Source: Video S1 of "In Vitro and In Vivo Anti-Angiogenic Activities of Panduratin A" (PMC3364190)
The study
The authors test whether Panduratin A, a chalcone isolated from Boesenbergia rotunda, affects blood vessel growth, using cultured human endothelial cells, Matrigel plugs in mice, and zebrafish embryos. Embryos were dechorionated and put into treatment at 24 hours post-fertilisation (hpf), kept in it for 24 h, then returned to normal embryo water for another 24 h before filming.

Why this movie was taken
It is the vehicle control (0.1% DMSO, no Panduratin A, 28.5°C) for comparison with treated embryos. It shows live zebrafish at 72 hpf through a camera on a Zeiss inverted microscope, lateral view, anterior to the right. The image is greyscale transmitted light in a single panel; no fluorescent marker or strain is mentioned. The vessels of interest are the intersegmental vessels (ISVs) of the trunk. The first and last frames show different fields of view; whether they show the same embryo is not stated. Frame interval, playback speed and scale are not given; many frames are duplicates.

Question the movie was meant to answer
What are the intersegmental vessels and the blood flow in them like in control embryos at 72 hpf?

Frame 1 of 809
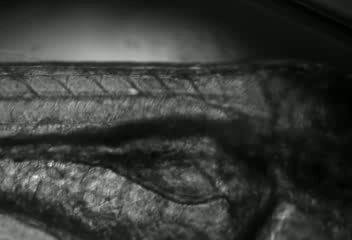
The system is the trunk circulation of a 72 hpf zebrafish larva, the vehicle-treated baseline for asking whether Panduratin A impairs vessel growth. The heart drives blood tailward through the dorsal aorta beneath the notochord, and the cardinal vein returns it. Between them and the dorsal longitudinal vessel run the intersegmental vessels, about one pair per somite boundary. In other work, endothelial cells sprout from the aorta at around 23 hpf, climb between somites and fuse dorsally; from about 30–32 hpf, sprouts from the cardinal vein convert some of them into veins (PMC6737902). Treatment from 24 to 48 hpf therefore covers most of both steps, and this DMSO embryo should show what results when growth is unhindered.

The trunk here is straight and regularly segmented, with evenly spaced oblique lines crossing its dorsal part above the pale notochord. These are the myosepta at the segment boundaries, which the vessels roughly follow, but without an endothelial marker the vessel walls cannot be separated from them by shape alone. The axial vessels should lie directly beneath the notochord, between it and the broad dark band, which is probably mostly pigment. Granular yolk remains beneath the viscera, still feeding the larva. Normal patterning is evident, but a single frame cannot show flow; moving blood cells would be the test of open, perfused vessels.

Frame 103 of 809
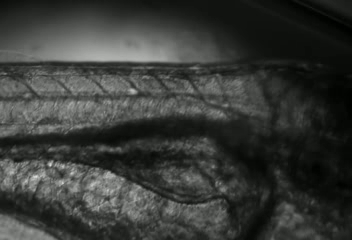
Blood is passing through the trunk's intersegmental vessels while the heart beats. The somites and notochord hold still, yet at least five narrow, gently zigzag lines, about one somite apart, keep changing brightness from one picture to the next, two to four times as much as the muscle between them. Each runs from the back across the notochord toward a much more restless axial line directly beneath it. Small cells replacing one another in narrow tubes explain this; fixed myosepta would not change. The axial line is almost certainly blood in the dorsal aorta, lying just above the dark band, whose steadiness suits pigment. Fine restless lines over the yolk are probably subintestinal vessels.

The picture is renewed only about every sixth frame, too seldom to follow one cell or read its direction. In front of the yolk, where the heart lies, the tissue brightens roughly every 30 frames. With such sampling this cannot give a true rate; from other work, a 72 hpf heart beats nearly three times a second (PMC13262856).

A dark oval body, about a quarter of a somite long, also crosses the trunk midway, turning as it goes and cutting across vessels and muscle alike. That is not a circulating cell; it is probably a small organism swimming over the skin.

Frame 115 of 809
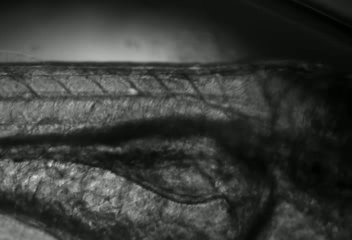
Blood keeps passing through the intersegmental vessels, which still change from picture to picture at the same sites while the somites, notochord and yolk hold still. The line directly beneath the notochord is the most restless, as expected of the fuller stream in the dorsal aorta.

The dark mark that becomes distinct over the notochord, just below and tailward of one segment boundary, is not one of these cells. It is an elongated body about a quarter of a somite long, two to three times the grain seen in the vessels. It drifts ventrally and tailward, changing its tilt as it goes, and lies between two vessel lines rather than along one. Together with the oval that crossed the trunk earlier, this fits a small organism moving over the skin, probably a protozoan in the dish water, better than a red cell confined to a capillary.

In front of the yolk the tissue shifts only faintly in brightness and outline, compatible with the heartbeat but adding little to it.

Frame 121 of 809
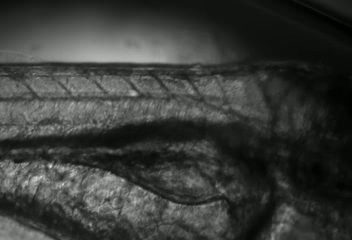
The larva has probably shifted its body very slightly, by a small muscle twitch or a slight roll. The back and notochord sit a little closer to the yolk, while the yolk's lower edge and the surroundings hardly move. Several segment boundaries toward the head now look longer or straighter, and the notochord's texture changes, as if a slightly different depth of tissue is in focus. Nothing suggests the vessels were remodelled, which would take far longer. Across this single step the shift hides the changes that marked blood in the intersegmental vessels, so flow can be neither read nor ruled out for the moment.

The dark oval body has not vanished: it has jumped ventrally, almost across the notochord, and now lies near its lower edge. So long a jump away from any vessel line supports a swimming organism over the skin rather than a red cell.

In front of the yolk, the tissue brightens and changes outline again, still compatible with a beating heart, although body movement now confounds that reading too.

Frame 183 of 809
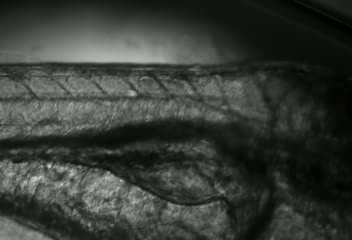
The heart probably keeps cycling and blood keeps passing through the intersegmental vessels while the larva stays still. The pale tissue just in front of the yolk dims, brightens again and dims once more, and a narrow pale streak beside it changes length; the yolk edge, notochord and segment boundaries hold their positions, so body movement no longer confounds this reading. The sampling still gives no true rate.

The same narrow lines, about one per somite, again change from picture to picture where the muscle between them does not, most clearly in the vessels on either side of the middle trunk, and the aorta beneath the notochord remains the most restless line. Their course is unchanged, as expected of a pattern already established.

The dark oval body doubles back headward over the notochord, turns tailward again, then climbs toward the back in ever shorter steps and nearly stops at the upper edge of the muscle. It turns its long axis as it goes and loops across muscle between vessels, which no cell inside a vessel could do, so it should not be counted as intersegmental flow.

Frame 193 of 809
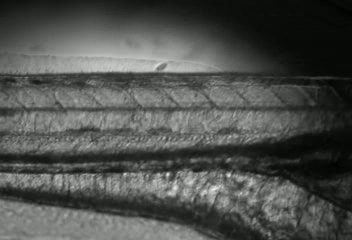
The trunk circulation is now in view further tailward, in what is almost certainly the same larva. The body, yolk and fin fold slide headward together without bending while the illumination pattern stays put, so the larva was probably repositioned rather than swimming. Just before the heart region left view, the tissue in front of the yolk brightened once more, as expected of a continuing heartbeat.

The somites here, above the tapering yolk, have the same regular oblique boundaries, so the segmental plan guiding the intersegmental vessels continues along the trunk. The vessel walls still cannot be separated from the myosepta by shape, and while the body slides, passing cells cannot be told from the shift.

Directly beneath the notochord runs a fine beaded line, at the same level as the restless line in the part of the trunk seen before. The beads are therefore probably red cells filling the dorsal aorta. The dark band below it is probably mostly pigment.

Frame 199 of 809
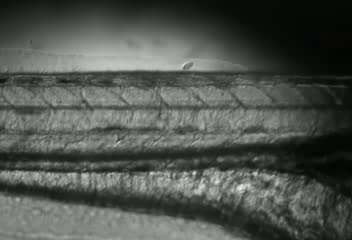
The trunk's segmental plan now shows on both sides of the notochord, which is the layout the intersegmental vessels follow from the axial vessels to the back. The larva has moved a little further headward in view without bending, so it was again probably repositioned. Below the notochord, fine oblique lines now stand out, slanting opposite to the dorsal boundaries and about one somite apart. They are probably the ventral arms of the chevron-shaped myosepta.

The beaded line beneath the notochord has given way to smoother tissue while these lines sharpened, so a different depth, nearer the muscle surface, is probably in focus. Red cells in the deeper aorta would drop out of that plane, so their loss from view does not mean that blood stopped.

A thin dark line now runs from the back down through one dorsal boundary and across the upper notochord, steeper than the myoseptum beside it. That is the upright course of the vessels already seen carrying cells further headward, so it is a good candidate for another one. Because the body moved in this step, no passing cells can be read in it here.

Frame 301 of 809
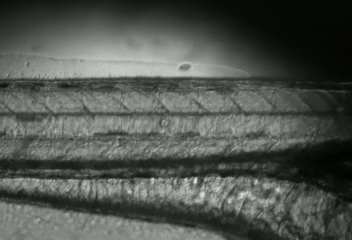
Blood is flowing through this stretch of trunk as well: about seven narrow lines, one per somite, keep changing from picture to picture between the back and the notochord's lower edge, while the muscle between them changes less. They join a strongly restless line directly beneath the notochord, the dorsal aorta, and a second restless line runs below it along the upper edge of the dark band, where the posterior cardinal vein should lie. The dark line that crossed the upper notochord fades, but its site is one of these changing lines, so it was probably an intersegmental vessel with red cells in it.

The larva settles ventrally by a small amount. It also jerks headward twice, by about a fifth of a somite, and eases back over the following pictures without bending; a nudge of the dish or a small twitch could do this. Roll or focus brings a more superficial layer into view: a small ringed body sharpens over the middle of the notochord and stays fixed relative to the nearby segment boundary. Its place suggests a lateral-line neuromast, a rosette of sensory and support cells in the skin at the horizontal myoseptum, although a notochord vacuole is possible.

No single cell can be followed, so flow direction remains unknown.

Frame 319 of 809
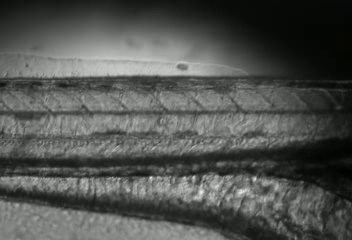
Red cells fill the dorsal aorta beneath the notochord, and blood continues through the segmental branches above it. The larva drifts only slightly, with no bending, yet a row of small, fairly evenly spaced beads sharpens along this strip, then becomes more extended and irregular. The nearby oblique myosepta remain recognisable throughout, so drift alone does not explain the changing texture, and once it is allowed for, the aortic strip still changes more than any other tissue along the trunk. A weaker restless strip below it is probably the posterior cardinal vein.

Focus probably also moves a little deeper: the ringed body softens and the mark in the fin fold loses its bright rim. A plane nearer the midline would bring the aorta into better view.

The dorsal segment boundaries keep their spacing. Several of the narrow vessel lines beside them still change from picture to picture, though over so few pictures they are fainter than before. No cell can be followed, so direction and speed remain unknown.

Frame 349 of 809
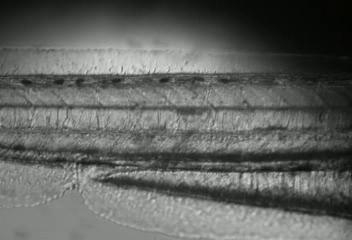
The trunk circulation is now in view at its transition to the tail, because the larva was moved headward in steps, without bending. The yolk extension tapers to its tip, and just behind it the ventral fin fold is interrupted at the vent, where the gut opens. The oblique segment boundaries continue past this level, so the plan guiding the intersegmental vessels extends into the tail. Dark patches along the back travel with the body and are probably melanophores.

Small round profiles sharpen beneath the notochord, give way to oblique myosepta, then return as a fine row when the notochord and muscle blur. This dependence on depth supports red cells in the dorsal aorta near the midline, but repositioning prevents me from following any cell or inferring flow.

Upright lines crossing the notochord are more closely spaced than one per somite, so many are probably vacuolated-cell borders or sheath texture rather than intersegmental vessels. Blood in the intersegmental vessels cannot be read while the body is moving; nothing suggests that it stopped.

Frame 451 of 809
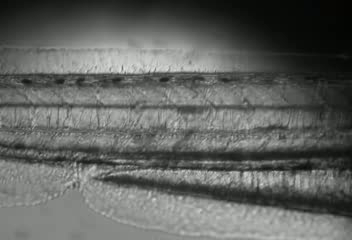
Intersegmental blood flow is now plain, because the larva lies almost still. Eight or more vessels, one per somite without a gap, keep changing from picture to picture along their whole height, about four to six times as much as the muscle between them. The vent, pigment patches and segment boundaries keep their places, and the closely spaced upright lines over the notochord persist, so those are structural while the vessels are filled with passing cells. A faint restless line along the back, linking their upper ends, is the dorsal longitudinal vessel.

Beneath the notochord the dorsal aorta is the most restless line, its beads replaced by a new pattern each time. Below it runs the vein, which steps dorsally at the vent, as the caudal vein should where it continues as the posterior cardinal vein.

Most of the branches appear to end at the aorta and are probably arteries. At least one passes it and reaches the vein, so it is probably an intersegmental vein; overlap of the left and right sides leaves some of these assignments uncertain. From other work, arteries and veins are about equally common along the trunk (PMC6737902). Pictures are too sparse to follow one cell, so direction and speed are not shown.

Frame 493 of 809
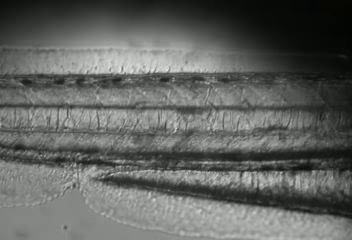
Blood keeps flowing through the segmental vessels while a different depth of tissue comes into focus. The same lines, one per somite, go on changing about three to four times as much as the muscle between them. Vent, pigment patches and segment boundaries stay put, but the dorsal fin edge softens and, mostly late in the interval, the upright lines over the notochord sharpen and lengthen at sites already marked. Their fixed positions and close spacing support borders of vacuolated notochord cells, whose turgor stiffens the body axis.

Above the notochord, a thin upright strand with paired light and dark edges becomes distinct at one segment boundary. It lies exactly along the most restless of the intersegmental vessels, the one that passes the aorta to reach the vein. The paired edges are therefore probably that vessel's walls or the column of cells inside it, seen as it comes into focus beside the neural tube.

The beads beneath the notochord fade into a smoother line. The aortic strip still changes from picture to picture, so this is a change of focus and not a halt in flow.

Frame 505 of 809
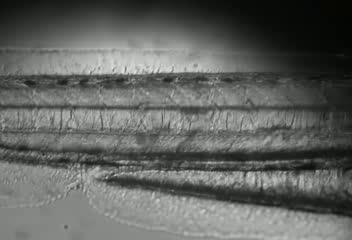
The larva's tail moves slightly headward and then partway back without bending, so it was probably nudged or drifted rather than contracting its muscle. The vent, the pigment patches along the back and the upright lines over the notochord shift together. Those lines keep their spacing and individual shapes throughout, which strengthens their reading as borders of vacuolated notochord cells. Streaming blood cells would not keep such a pattern.

The strand that marks one perfused intersegmental vessel loses contrast early and ends as faint, broken lines that have moved with the boundary. The dorsal fin edge and the tissue around the vent also soften, so the vessel is probably leaving the focal plane, and nothing suggests that it closed or emptied.

Beneath the notochord, the narrow line stays mostly smooth. With the body moving, blood cells cannot be read in the aorta or the intersegmental vessels during this step.

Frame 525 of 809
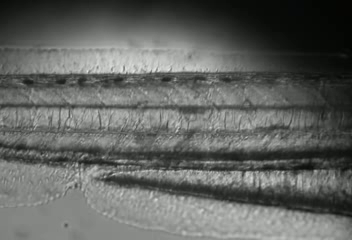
Blood continues through the intersegmental vessels as the larva's tail settles and lies nearly still. The same lines near the vent, one per somite, change about two to five times as much as the muscle between them, and the aorta beneath the notochord remains restless.

The focal plane probably also shifts through the muscle. From partway through, thin oblique lines sharpen above the notochord, about one per somite, running upward and tailward from its upper edge. That slant suits the dorsal arms of chevron-shaped myosepta, the connective sheets that transmit muscle force. They do not change as the vessels do.

The paired-edge strand stays visible as these lines appear, then weakens. It leans the other way from them and is still the most restless of the vessels, so an intersegmental vessel fits it better than neural-tube or muscle texture. Here the vessel and the dorsal arm of the myoseptum clearly follow different slants.

Beneath the notochord, the smooth line regains fine beading toward the tail end, as red cells in the aorta come back into focus. No single cell can be followed, so direction is not shown.

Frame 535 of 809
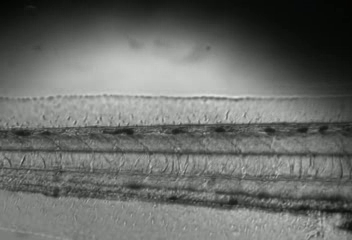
The larva's tail behind the vent now fills the view, probably because the larva was repositioned: body, fin folds and vent shift headward and ventrally without bending, quickly at first, then more slowly. Here the dorsal aorta runs above and the caudal vein below, probably in the coarse, granular strip among the ventral pigment patches; blood passes from one to the other at the tail's end and through the intersegmental vessels.

Midway, thin oblique lines sharpen above the notochord, about one per somite, and pale upright strands cross the notochord below some of them. Measured from the vent, at least three of these strands sit where vessels with passing cells lay just before the move, so they are probably the same intersegmental vessels, brought into focus. The oblique lines above them are more likely myosepta.

A regular row of beads lies beneath the notochord at that moment, then becomes smoother as curved notochord-cell borders sharpen. These are probably red cells in the aorta, leaving focus. The body moves too much in this step for flow to be read.

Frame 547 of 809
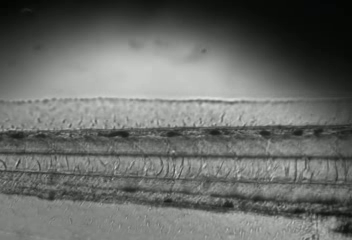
The tail vessels show no sign of remodelling; a different depth of the same tissue comes into focus. Pigment patches, fin edge and even particles in the water shift together slightly tailward and ventrally, so the dish or camera moved rather than the larva's muscle contracting.

The oblique dorsal myosepta fade while curved notochord-cell borders sharpen, as expected of a plane nearer the midline. One pale strand above the notochord, toward the head, leans against the myosepta and becomes clearer as they fade. Its distance from the vent is that of a vessel in which cells were passing before the tail was repositioned, so it is very probably that intersegmental vessel beside the neural tube. Faint segments crossing the notochord further tailward are probably parts of neighbouring vessels only partly in this plane.

Beading beneath the notochord remains patchy, and grain in the probable caudal-vein strip softens. With the field still shifting, these changes say nothing about flow.

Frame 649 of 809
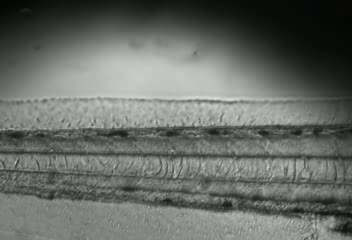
Blood is flowing through the tail's intersegmental vessels, and with the tail almost still the whole circuit shows. Eleven vessels, about one per somite with none missing, keep changing from picture to picture along their length, about two to six times as much as the muscle between them, while pigment cells and notochord-cell borders hold their shapes. The pale leaning strand toward the head is one of them. So are the short bright segments crossing the lower notochord near it, which are cells caught where vessels come into focus. Neither focus nor compression would pick out only these lines.

The vessels meet the dorsal longitudinal vessel along the back, where loops join neighbours. Below, some end at the aorta beneath the notochord and are probably arteries; at least three pass it and join the caudal vein, and are probably veins. The caudal vein runs through the granular strip among the ventral pigment patches and steps dorsally at the vent.

A mix of arteries and veins is what remodelling should have produced by this age. The pictures are too sparse to follow a cell, so direction and speed are not shown, and left and right vessels may overlap.

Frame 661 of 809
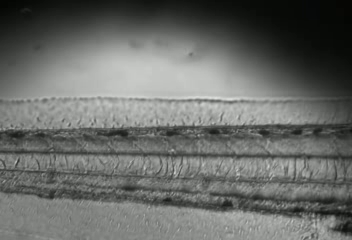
Blood continues through the tail's intersegmental vessels while the larva lies almost still. All eleven lines still change more than the muscle between them, most of them about four to six times as much, and the aorta and caudal vein stay restless above and among the ventral pigment patches.

The pale strand above the notochord, toward the head, lengthens to nearly reach the notochord, then shortens to its upper part, and short bright marks crossing the lower notochord break up and re-form at fixed sites. These lie on the vessel lines, whereas neighbouring notochord-cell borders hold their shapes, so red cells passing through narrow vessels explain the marks.

Focus also contributes to the strand's apparent length. As it shortens, thin oblique myosepta sharpen above the notochord, so the plane probably shifts slightly toward the muscle. The shortening therefore does not mean that the vessel emptied. No single cell can be followed, so direction is not shown.

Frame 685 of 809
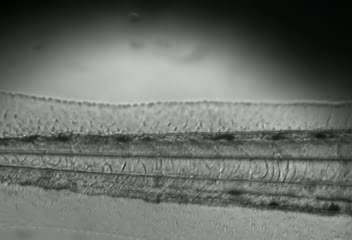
The larva's tail vessels show no remodelling; the larva was moved headward in one quick step, without bending, bringing more of the tail into view. Before and during this shift the oblique myosepta sharpen above the notochord. Just after it, one thin line can be traced from the back to the notochord's upper edge and on across the notochord. It may combine a myoseptum above with the upright part of an intersegmental vessel below, since vessel and dorsal septum come close together where they reach the notochord.

The line then fades as the same group of curved notochord-cell borders returns with its shapes intact, so focus, not emptying, explains its loss. Beading beneath the notochord likewise gives way to a smooth line, as red cells in the aorta leave the focal plane.

The granular strip continues tailward beneath the notochord, where the caudal vein plexus and its blood-forming tissue should lie. While the body moves, passing blood cells cannot be read, so this step adds nothing for or against flow in the vessels seen perfused just before.

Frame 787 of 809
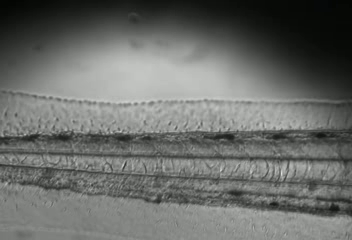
Blood flows steadily through the intersegmental vessels of this part of the tail, while the larva lies almost still. Ten vessels change from picture to picture about two to six times as much as the muscle between them. They include those seen before the move, shifted headward with the body, and two more toward the tail tip. One middle vessel is distinctly weaker than the rest, so fewer cells may be passing through it, or it may lie out of focus.

The connections repeat those seen before the move. Some vessels, including the two nearest the tail tip, end at the aorta and are probably arteries; at least three pass it and open into the caudal vein, and are probably veins. The strand toward the head that descends past a small bright spot at the notochord's upper edge is one of these veins, and the bright segments below it are cells in its course. Loops along the back join neighbouring vessels, and the aorta and caudal vein draw together tailward.

Between the notochord and the pigmented ventral band, a dark patch stays at its site but changes outline, near where another vein crosses. No single cell can be followed between pictures, so direction and speed are not shown.

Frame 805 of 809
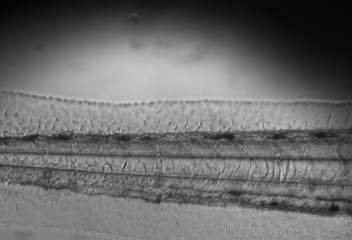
The tail circulation keeps its form and its flow as the recording nears its end. The larva lies almost still, and its pigment cells and notochord-cell borders hold their places, while the grain in the aorta and caudal vein keeps rearranging. All ten intersegmental vessels in view still change from picture to picture, two to more than six times as much as the muscle between them. The thin lines about one somite apart that reach the notochord's upper edge, and continue as faint upright strands across it, lie along or beside these vessels; their outlines can look fixed while cells pass inside. A diffuse dark patch just beneath the notochord, toward the head, fades and returns, which red cells bunching or a small focus change could explain.

Taken together, this control shows orderly segmental patterning with perfused intersegmental vessels at about every somite in view, from trunk to tail, joined above by the dorsal longitudinal vessel and below to the aorta or the vein. Individual cells could not be followed, so the direction and speed of flow are not shown.

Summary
In a zebrafish larva, the heart pumps blood tailward through the dorsal aorta. Intersegmental vessels distribute it dorsally and return it to the veins. This 72 hpf control keeps a straight, regularly segmented body throughout. Times are frame numbers; the picture is renewed only about every sixth frame. In frames 1–183, tissue in front of the yolk repeatedly brightens and dims, probably the heartbeat. From about 183 to 349, and again at 525–547 and 661–685, the larva is moved headward, so the view passes from trunk to vent to tail. Whenever it lies still (1–119, 121–183, 349–493, 547–661, 685–805), narrow lines about one somite apart keep changing while the muscle between them does not: blood cells are passing through the intersegmental vessels. The aorta, the caudal and cardinal veins and the dorsal longitudinal vessel change in the same way. Nothing suggests vessel growth or regression, as expected of an established network over a short recording. A dark oval body that wanders over the trunk (59–183) is probably an organism in the water, not a blood cell.

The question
This movie answers the question well for pattern and perfusion. Control intersegmental vessels are regularly spaced, complete and carrying blood: at least five in the trunk (1–103), eight or more near the vent (349–451), eleven in the tail (547–649) and ten further tailward (685–787), each usually changing two to six times as much as neighbouring muscle. No somite clearly within view and focus lacks one. Vessel walls are not marked, so vessels are recognised by the cells inside. In the same paper's Panduratin A movie (Video S2), the axial vessels change just as strongly but almost no intersegmental vessels do, apart from a short branch or two, so the contrast lies in the segmental branches; it rests on one movie each. Direction and speed remain unknown, because no cell can be followed between pictures.

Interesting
1. Some tail vessels end at the aorta while at least three pass it and open into the caudal vein (547–649, and again 685–787). These are probably intersegmental arteries and veins, as remodelling should leave by this age. Confidence is moderate, because left and right sides overlap. High-speed imaging of a *kdrl* endothelial reporter with a *gata1* red-cell reporter would show each vessel's connection and flow direction, and whether Panduratin A affects arteries and veins alike.

2. Notochord-cell borders look upright and closely spaced near the vent (451) but curved and irregular in the tail (547, 805). Vacuolated cells may be packed differently or less mature tailward, affecting axial stiffness. The difference is fairly clear, but focus may contribute, so the cause is uncertain. A membrane label with three-dimensional imaging at several ages would test it.

3. Short dark marks lie along the base of the tail's dorsal fin fold (547, 805). They may be mesenchymal cells entering the fold from the trunk. Confidence is low: no migration was seen, and skin or pigment cells are possible. Time-lapse imaging of a fin-mesenchyme reporter over hours, in control and Panduratin A embryos, would show identity, movement and any drug effect beyond vessels.

